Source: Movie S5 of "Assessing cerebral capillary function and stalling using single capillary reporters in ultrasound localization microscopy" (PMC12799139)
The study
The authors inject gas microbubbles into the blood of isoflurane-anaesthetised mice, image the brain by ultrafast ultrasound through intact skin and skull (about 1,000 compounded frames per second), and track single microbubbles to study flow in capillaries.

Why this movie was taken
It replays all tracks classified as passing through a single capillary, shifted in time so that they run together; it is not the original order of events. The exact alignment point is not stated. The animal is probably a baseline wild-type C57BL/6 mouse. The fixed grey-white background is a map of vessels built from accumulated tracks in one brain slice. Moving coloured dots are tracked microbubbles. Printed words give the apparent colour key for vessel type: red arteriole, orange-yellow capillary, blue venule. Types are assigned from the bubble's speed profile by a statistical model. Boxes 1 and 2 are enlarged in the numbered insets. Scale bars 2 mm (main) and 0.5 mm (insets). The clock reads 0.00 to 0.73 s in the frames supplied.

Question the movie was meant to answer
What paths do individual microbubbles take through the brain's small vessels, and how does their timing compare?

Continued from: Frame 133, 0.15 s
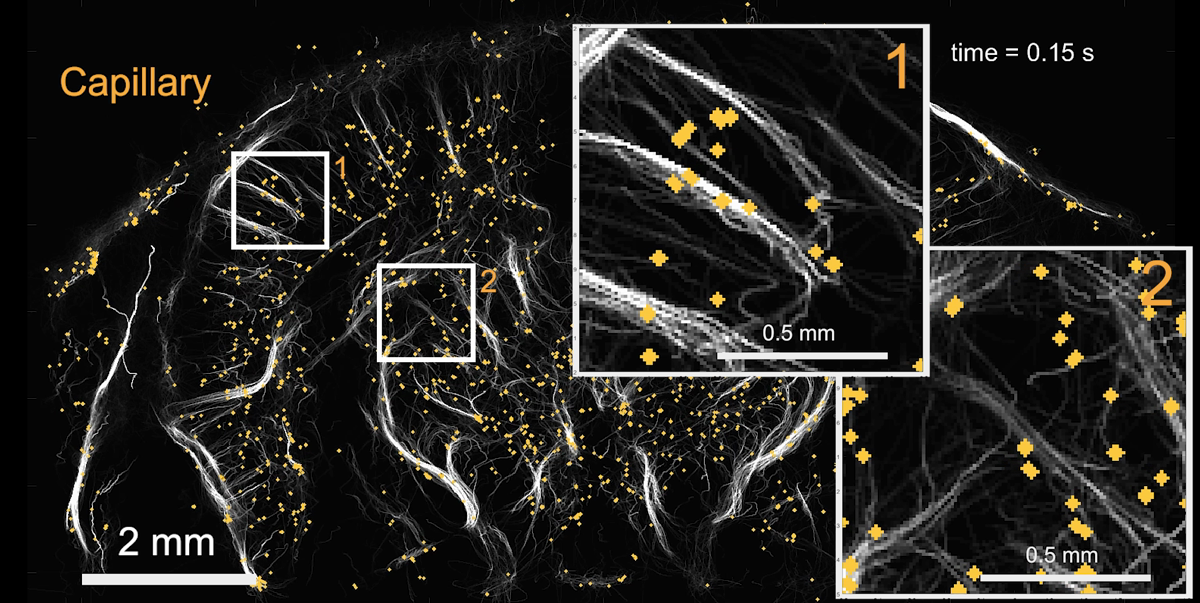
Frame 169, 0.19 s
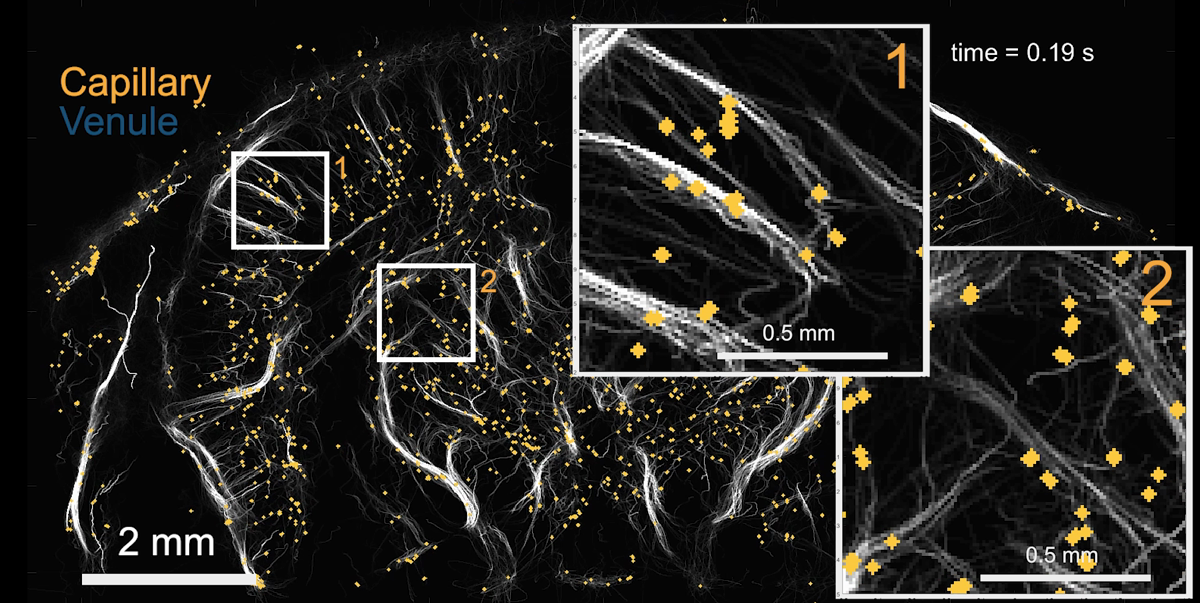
The microbubbles are still in the capillary bed about 0.13 s after the switch. None is venular yet, although the venule label is fading in, which suggests the first exits are near.

Flow remains intermittent within single paths. In box 2, a bubble beside the larger bundle travels about 0.1 mm and then holds for the last 0.01 s, while another beside the oblique vessel covers about 0.065 mm, slowing to a near halt. A bubble near the inner end of box 1's middle vessel similarly moves 0.08 mm, then stops. By contrast, one entering from the top of box 2 runs steadily at about 3 mm/s toward slower bubbles, some drifting the opposite way, as a mesh allows.

One bubble beyond the oblique vessel stays within about 0.015 mm throughout. A red cell plug or adhering leukocyte could hold it, but capillary stalls seen by other methods often last seconds, so slow flow or movement through the slice remains equally plausible.

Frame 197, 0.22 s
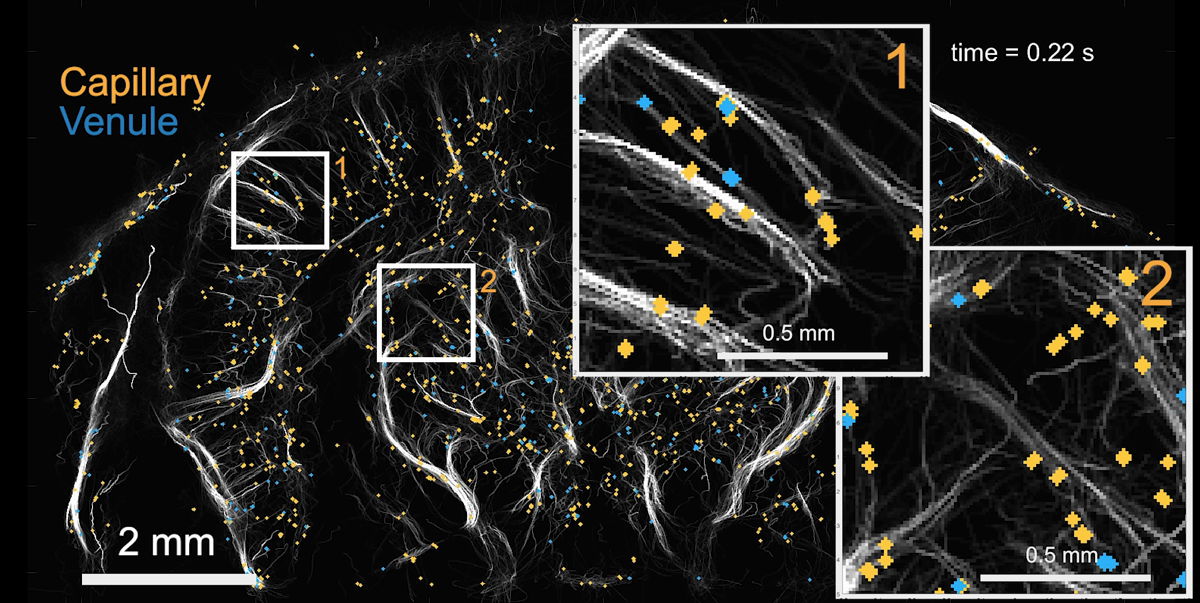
The fastest microbubbles now reach the drainage side: venule-class bubbles first appear about 0.13 s after the shared capillary switch, and by the end of this interval about a quarter are venular, spread across cortex and deeper brain. Unlike entry, exit is staggered, bubble by bubble, which supports alignment at capillary entry and shows unequal transit times through the bed. The start of exit is nevertheless abrupt: none converts before this moment, then conversions begin within a few milliseconds in widely separated regions. Real transit times would more likely tail off toward the short end, so a minimum capillary duration imposed by the tracking or model probably sets this first exit.

Newly venular bubbles do not all speed up alike. In box 2, one near the top advances about 0.08 mm in 0.01 s (near 8 mm/s), as expected where capillaries merge, while one near the bottom barely shifts. In box 1, the first to convert curves inward for about 0.1 mm, probably in a small venule that has not yet joined an outward-draining trunk.

Meanwhile a capillary bubble on the oblique vessel's path stays within about 0.01 mm, suggesting slow flow, a brief pause or movement through the slice.

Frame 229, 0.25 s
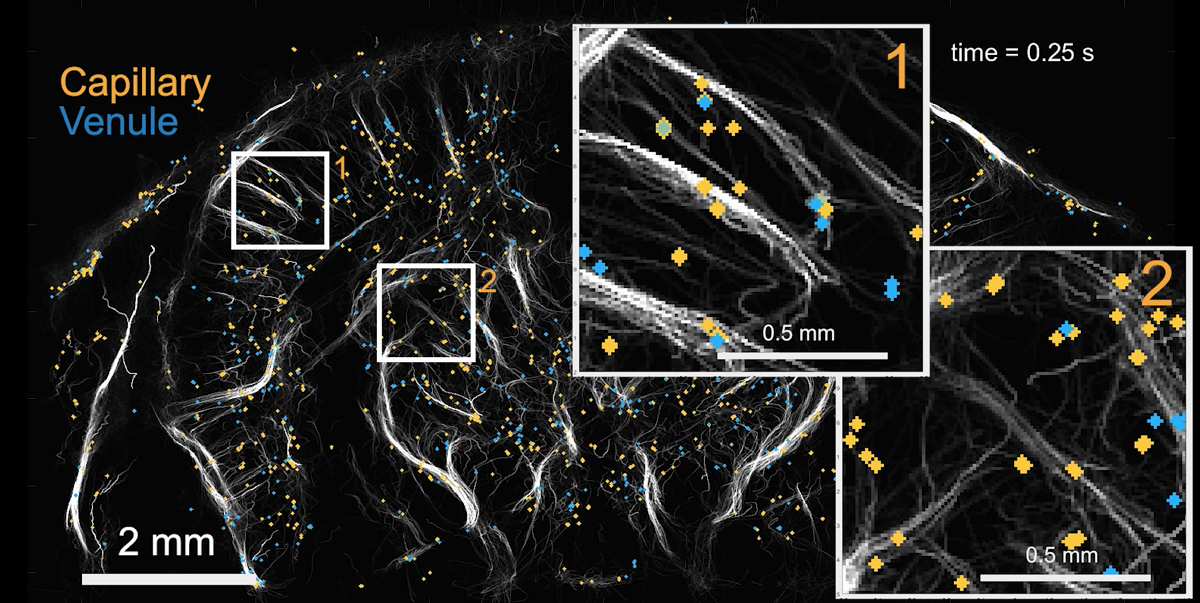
The brain is now collecting blood from the capillary bed into draining vessels, and some venule-class microbubbles speed up as flow converges. The clearest case is beside the lower penetrating vessel in box 1: two creep at first, then run about 0.2 mm outward toward the cortical surface in roughly 0.01 s, the direction expected in an ascending venule. In box 2, a venular bubble along the oblique vessel's path quickens to near 10 mm/s.

Drainage is not uniform. The first bubble to convert in box 1 continues inward by about 0.2 mm, so it has probably joined an inward-draining tributary, or it is misclassified. One in upper box 2 hovers within about 0.03 mm despite its venule class, perhaps in a slow post-capillary segment or moving through the slice.

Most bubbles are still capillary. Two beside the oblique vessel hold for about 0.015 s, then move apart by 0.03–0.045 mm each, favouring brief hesitation over a lasting stall.

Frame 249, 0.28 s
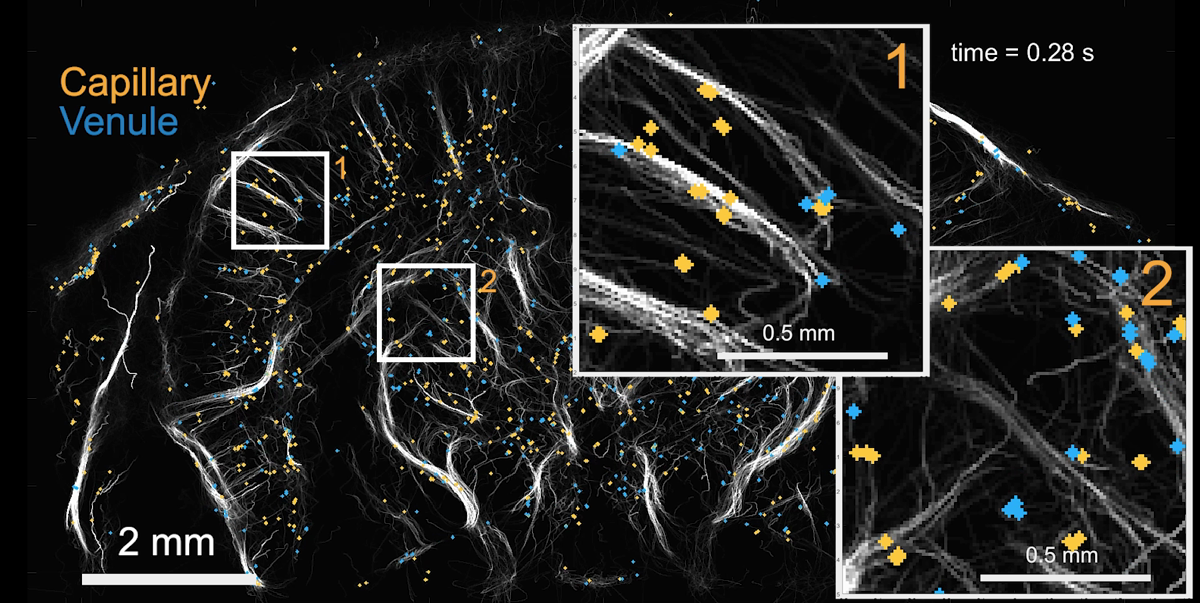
Blood leaving the capillary bed now gathers into draining routes, and many more microbubbles in both boxes have converted to venule class. In box 1, one runs about 0.2 mm outward along the upper penetrating vessel and leaves toward the surface. Another, starting deep, covers a similar distance to the inner end of the middle vessel. Both fit ascending cortical venules, and since arteriolar bubbles moved inward along these paths earlier, arterioles and venules probably run close together or overlap in depth.

In box 2, a stream of venular bubbles moves dorsally along the larger bundle. The fastest runs the length of it, about 0.4 mm at a steady 24 mm/s, while companions cover about 0.2 mm at roughly 7–15 mm/s, so the bundle probably holds a collecting vein beside smaller tributaries. The hesitating marker below the oblique vessel proves to be several superimposed bubbles: they convert almost together and move about 0.12–0.14 mm away on one shared route, so they were only delayed. They may be separate passages through one capillary, or repeated tracks of one bubble.

Another convert on the oblique vessel barely advances, and a capillary cluster farther below it stays within about 0.01 mm for 0.03 s: perhaps a stall, slow flow or movement through the slice.

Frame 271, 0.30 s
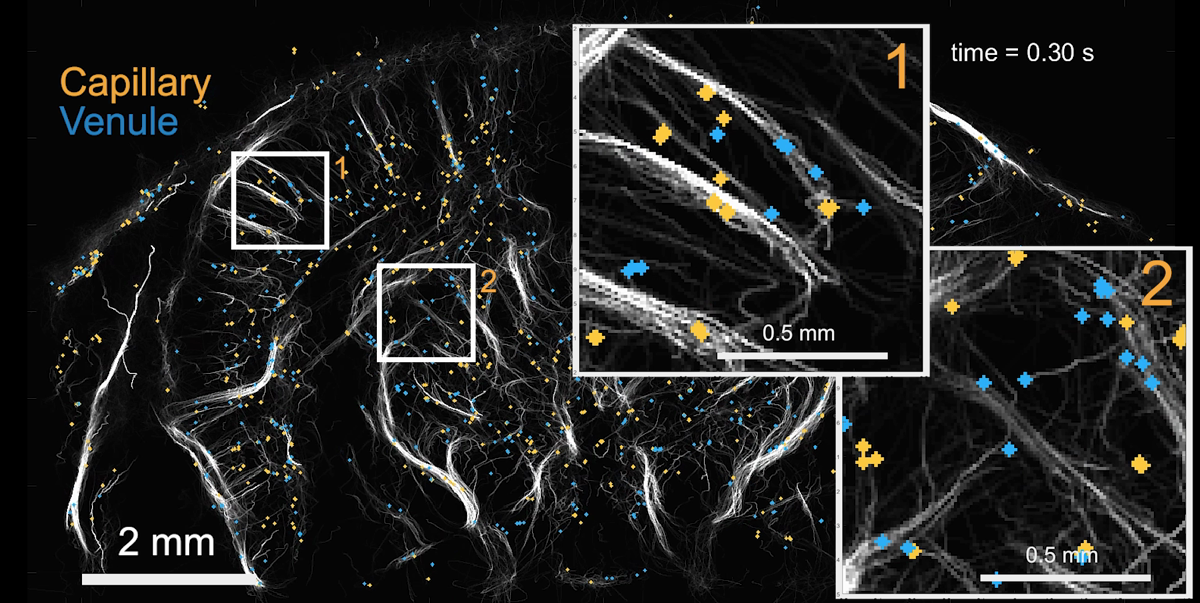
Blood now leaves the capillary bed quickly along several drainage routes, and bubbles that had been delayed rejoin the flow. In box 2, the venular bubble that barely advanced on the oblique vessel is joined by a capillary neighbour that converts. Both then run about 0.3 mm toward the vessel's head, at up to roughly 20 mm/s, before parting. Arteriolar bubbles ran the other way along this path, away from the head, so an artery and a vein probably lie side by side or overlap here. Tributaries normally merge, so the parting probably reflects overlapping veins. The speed is high for a small venule, so a larger vein or misclassification is possible.

In box 1, venular bubbles move outward about 0.17 mm along the upper vessel and 0.25 mm from the middle vessel's inner end, supporting ascending venules. Another site holds nearly still as capillary, then converts and moves 0.14 mm outward.

At least one member of the slow cluster below the oblique vessel converts and leaves, which weakens my suggestion of a stall there. A capillary bubble nearer the bundle still shifts only about 0.01 mm.

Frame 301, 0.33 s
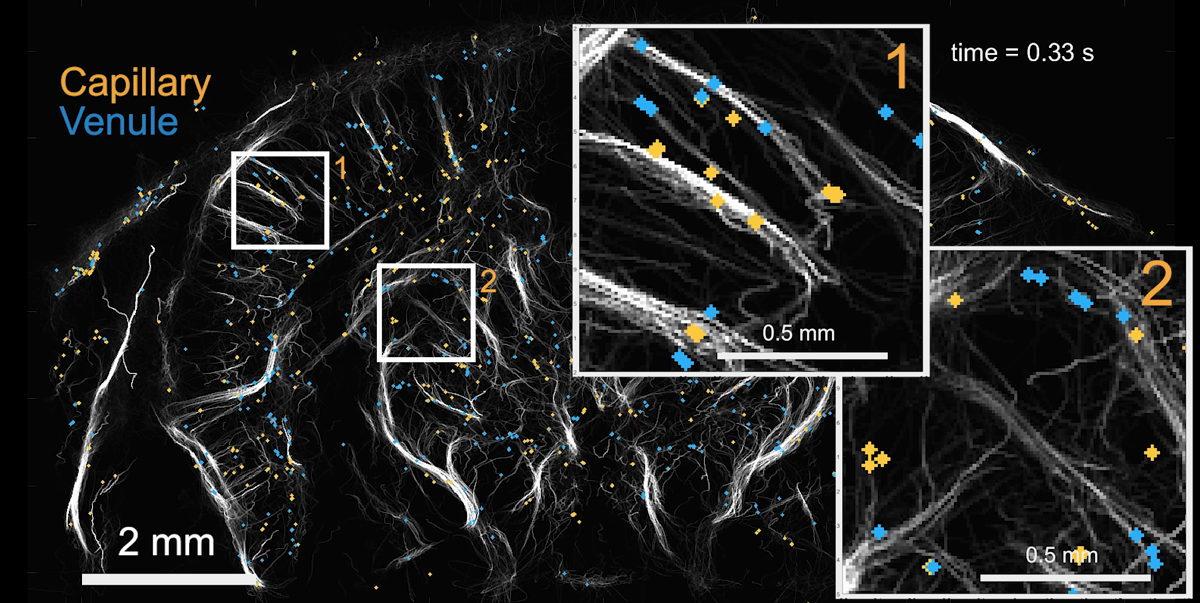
Draining vessels now show convergence most clearly. In box 1, three venule-class microbubbles follow one another outward along the upper penetrating vessel, for up to about 0.5 mm in 0.03 s, the first two at roughly 15–18 mm/s for most of the way and the last at about 12 mm/s. Two others run outward beside them and come together on a fainter path; the one behind catches up by quickening from about 12 to 21 mm/s. This strongly supports ascending cortical venules, and that acceleration is what merging tributaries would produce by putting more flow through one channel.

In box 2, the two bubbles that parted beyond the oblique vessel turn, draw together and run dorsally for about 0.3 mm at roughly 20 mm/s, then appear to curve toward the dorsal end of the larger bundle. Their split was therefore temporary, which weakens my reading of separate veins; a shared curved route is plausible.

Capillary transit remains uneven. The nearly stationary bubble near the larger bundle finally moves off by about 0.03 mm, favouring hesitation over a lasting stall. Three capillary bubbles at the box's lateral edge shift less than 0.02 mm. If recorded at separate times, they probably mark a persistently slow route, or vessels running through the slice, rather than one passing plug.

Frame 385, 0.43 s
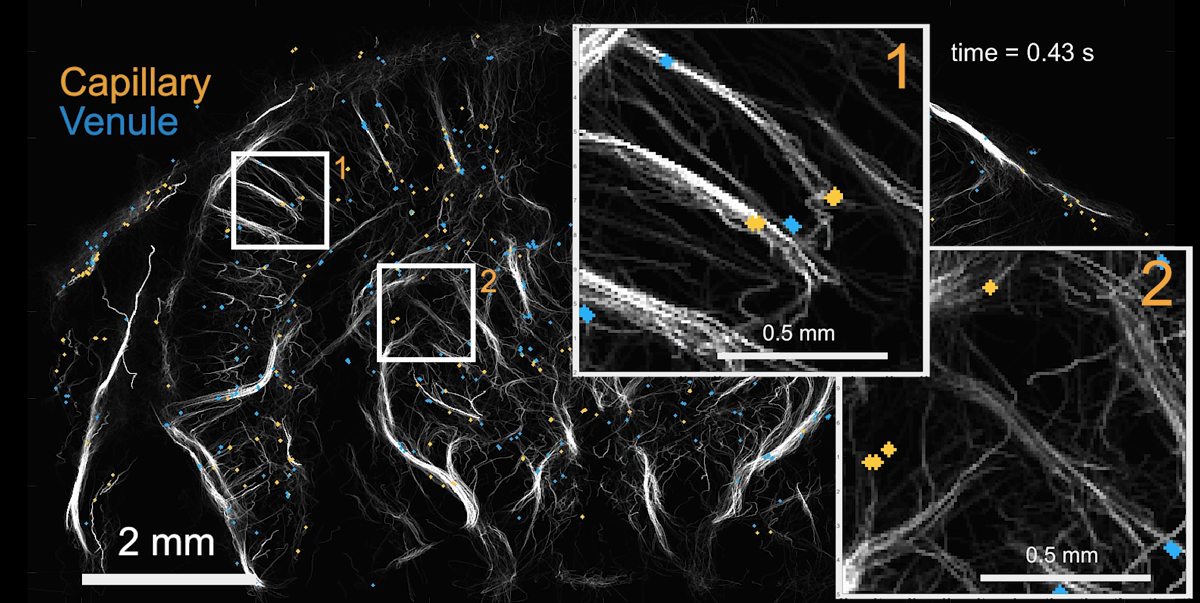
Most microbubbles have now drained or their tracks have ended, leaving the slow tail of capillary transit: about a third remain across the slice and far fewer in either box, yet some are still capillary about 0.37 s after entry. Long or poorly driven paths through the mesh would produce such a tail.

Slow transit often ends abruptly. On box 1's lower penetrating vessel, a capillary bubble shifts only about 0.05 mm in 0.07 s, then converts and runs outward about 0.3 mm in 0.03 s. Another converts at the inner end of the upper vessel and runs outward at roughly 13–15 mm/s. Both again fit capillaries emptying into ascending venules, and the first favours slow flow or a temporary hold over a lasting stall.

In box 2, the larger bundle carries venular flow both ways. The pair that curved over from the oblique vessel's side enters its dorsal end and runs ventrally by more than 0.2 mm at about 20 mm/s before its tracks end; later, others move dorsally by up to 0.36 mm, quickening from about 5 to 12 mm/s. The bundle therefore probably holds several veins draining in opposite directions, or some of these bubbles are misclassified. The three capillary bubbles at the box's lateral edge only rearrange within about 0.06 mm over 0.1 s, supporting a persistently slow route, though through-slice travel remains possible.

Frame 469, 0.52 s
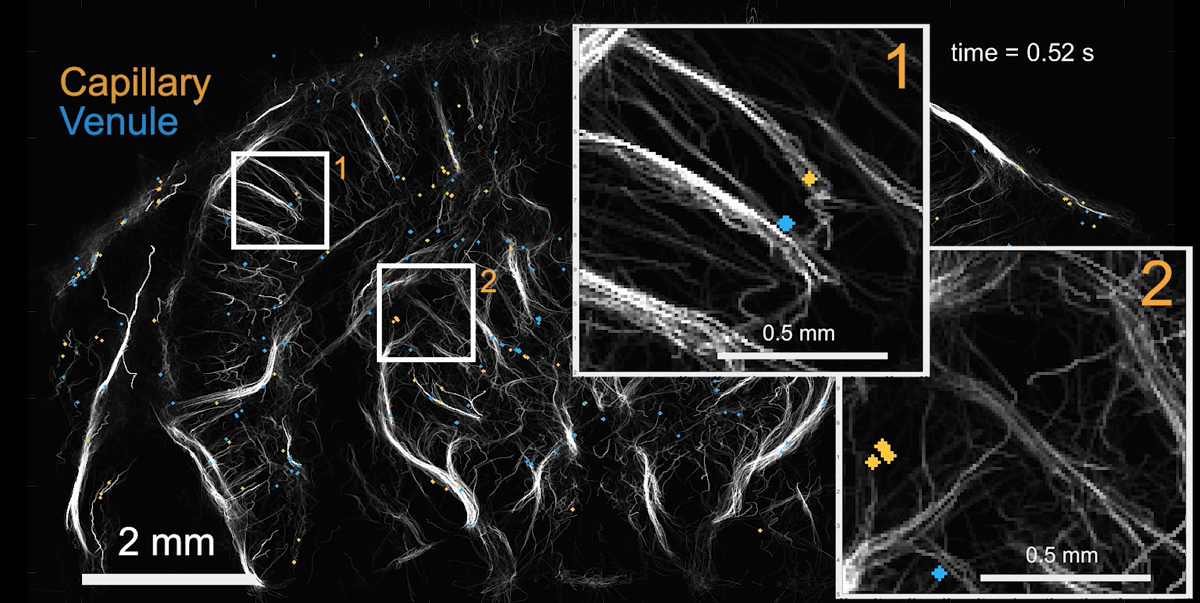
The capillary bed is emptying its slow remainder: fewer microbubbles remain, some still capillary about 0.46 s after entry.

In box 1, a venular bubble, perhaps two superimposed, runs outward beside the middle vessel for about 0.6 mm in 0.045 s, quickening from roughly 11 to 16 mm/s, as expected where tributaries merge. Behind it, a capillary bubble creeps inward about 0.13 mm, then converts near the vessel's inner end. It appears to turn and reach the place where the first run began, probably entering the same ascending venule; a second bubble could also explain the later positions. Such a detour would lengthen transit. The capillary bubble at the upper vessel's inner end gains only about 0.09 mm, in uneven steps.

In box 2, a venular bubble leaves the thick trunk at the ventrolateral corner and runs about 0.5 mm medially alongside finer branches, at roughly 18 mm/s before slowing to about 10. Converging veins should carry blood the other way and speed it up, so this may be a misclassified arteriolar bubble or a vein at another depth. The three lateral bubbles shuffle within about 0.08 mm without net progress. That fits steady slow flow less well than I suggested and makes stall-like holding more plausible, although through-slice travel or localisation jitter could contribute.

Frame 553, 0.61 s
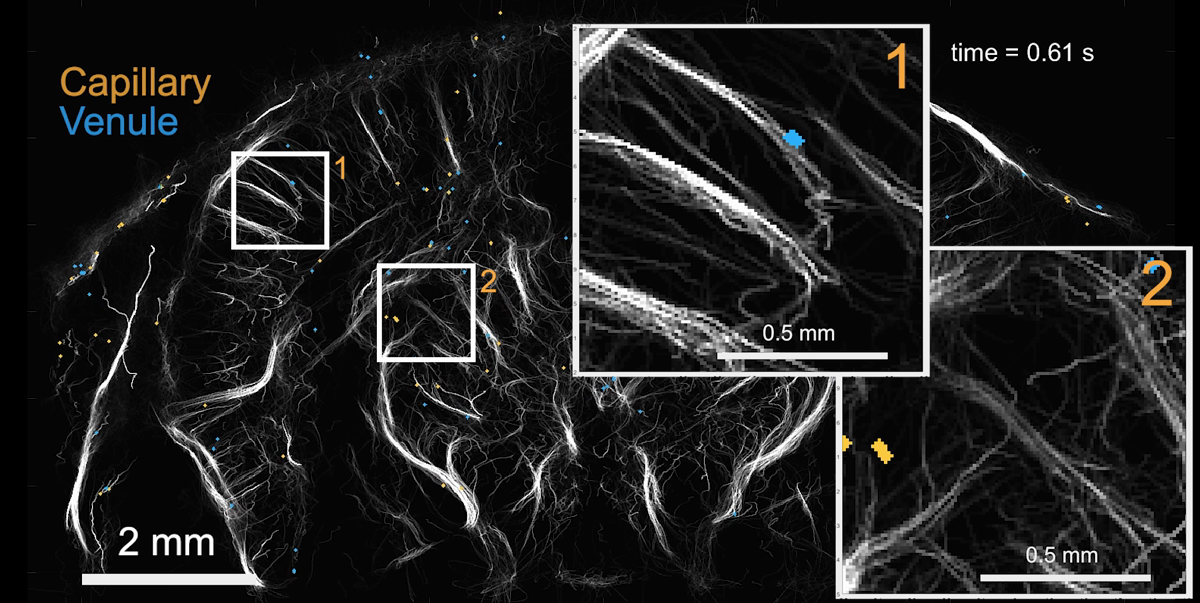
The microbubbles left in the capillary bed keep draining one at a time, and some are still capillary about 0.55 s after entry. In box 1, the bubble that converted near the middle vessel's inner end runs outward about 0.6 mm, speeding up from roughly 11 to 15 mm/s. It repeats its predecessor's path and speeds closely, which supports my suggestion of one shared ascending venule and suggests that the vessel sets this acceleration, as merging tributaries would.

The capillary bubble on the upper vessel creeps outward at about 1 mm/s for 0.08 s, converts, then covers about 0.05 mm in the last 0.015 s (over 3 mm/s). It had been delayed, not trapped, and is probably just entering a small venule.

In box 2, one of the three lateral bubbles appears to leave the group, moving laterally about 0.12 mm in uneven steps, so stall-like holding was at most temporary for that one. The other two stay within about 0.05 mm; a longer hold or through-slice travel remains possible for them.

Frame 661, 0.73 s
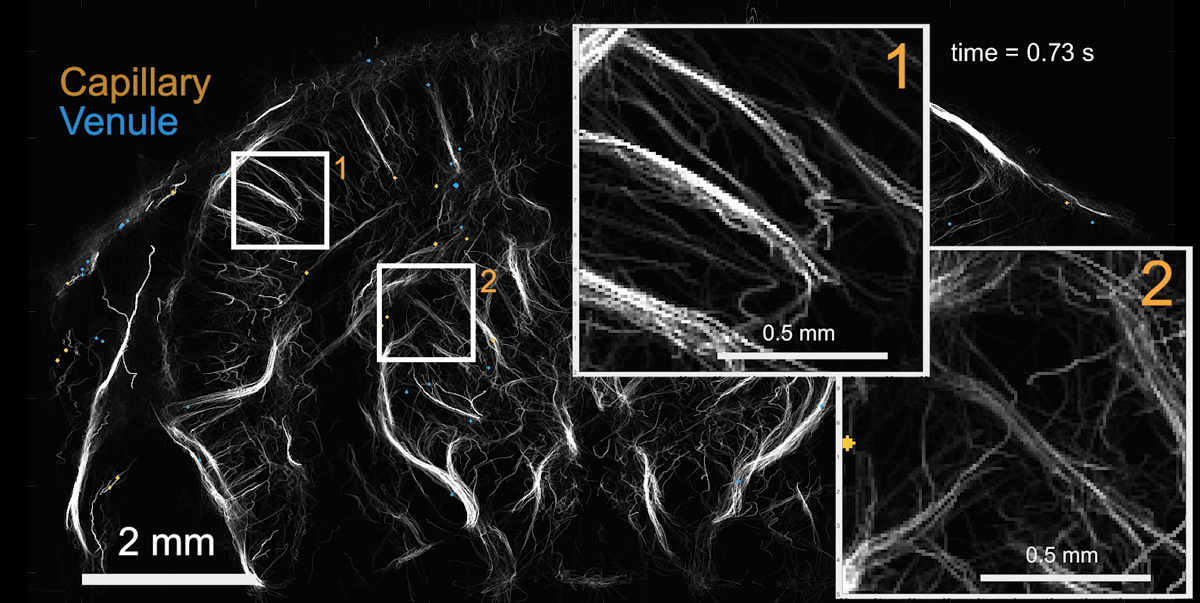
The capillary bed releases its slow stragglers, and only about 2% of the microbubbles seen at entry are still classed as capillary about 0.67 s later. In box 1, the delayed bubble now runs outward along the upper vessel for roughly 0.5 mm, speeding up from about 5 to 14 mm/s before it leaves the view. This supports its entry into an ascending venule whose flow grows as tributaries join, though it starts slower than earlier bubbles on a similar path, perhaps in a neighbouring vessel or at another cardiac phase.

In box 2, the last two bubbles holding near the lateral edge both let go. One converts to venule class after only a small shift, then moves about 0.06 mm dorsally at 4–5 mm/s before its track ends, as if released into a small venule. The other moves laterally about 0.1 mm in 0.03 s. Neither was lastingly stalled there; temporary holding, slow flow or travel through the slice all remain possible. One capillary bubble lingers at the box edge; tracks this short cannot show whether it is stalled.

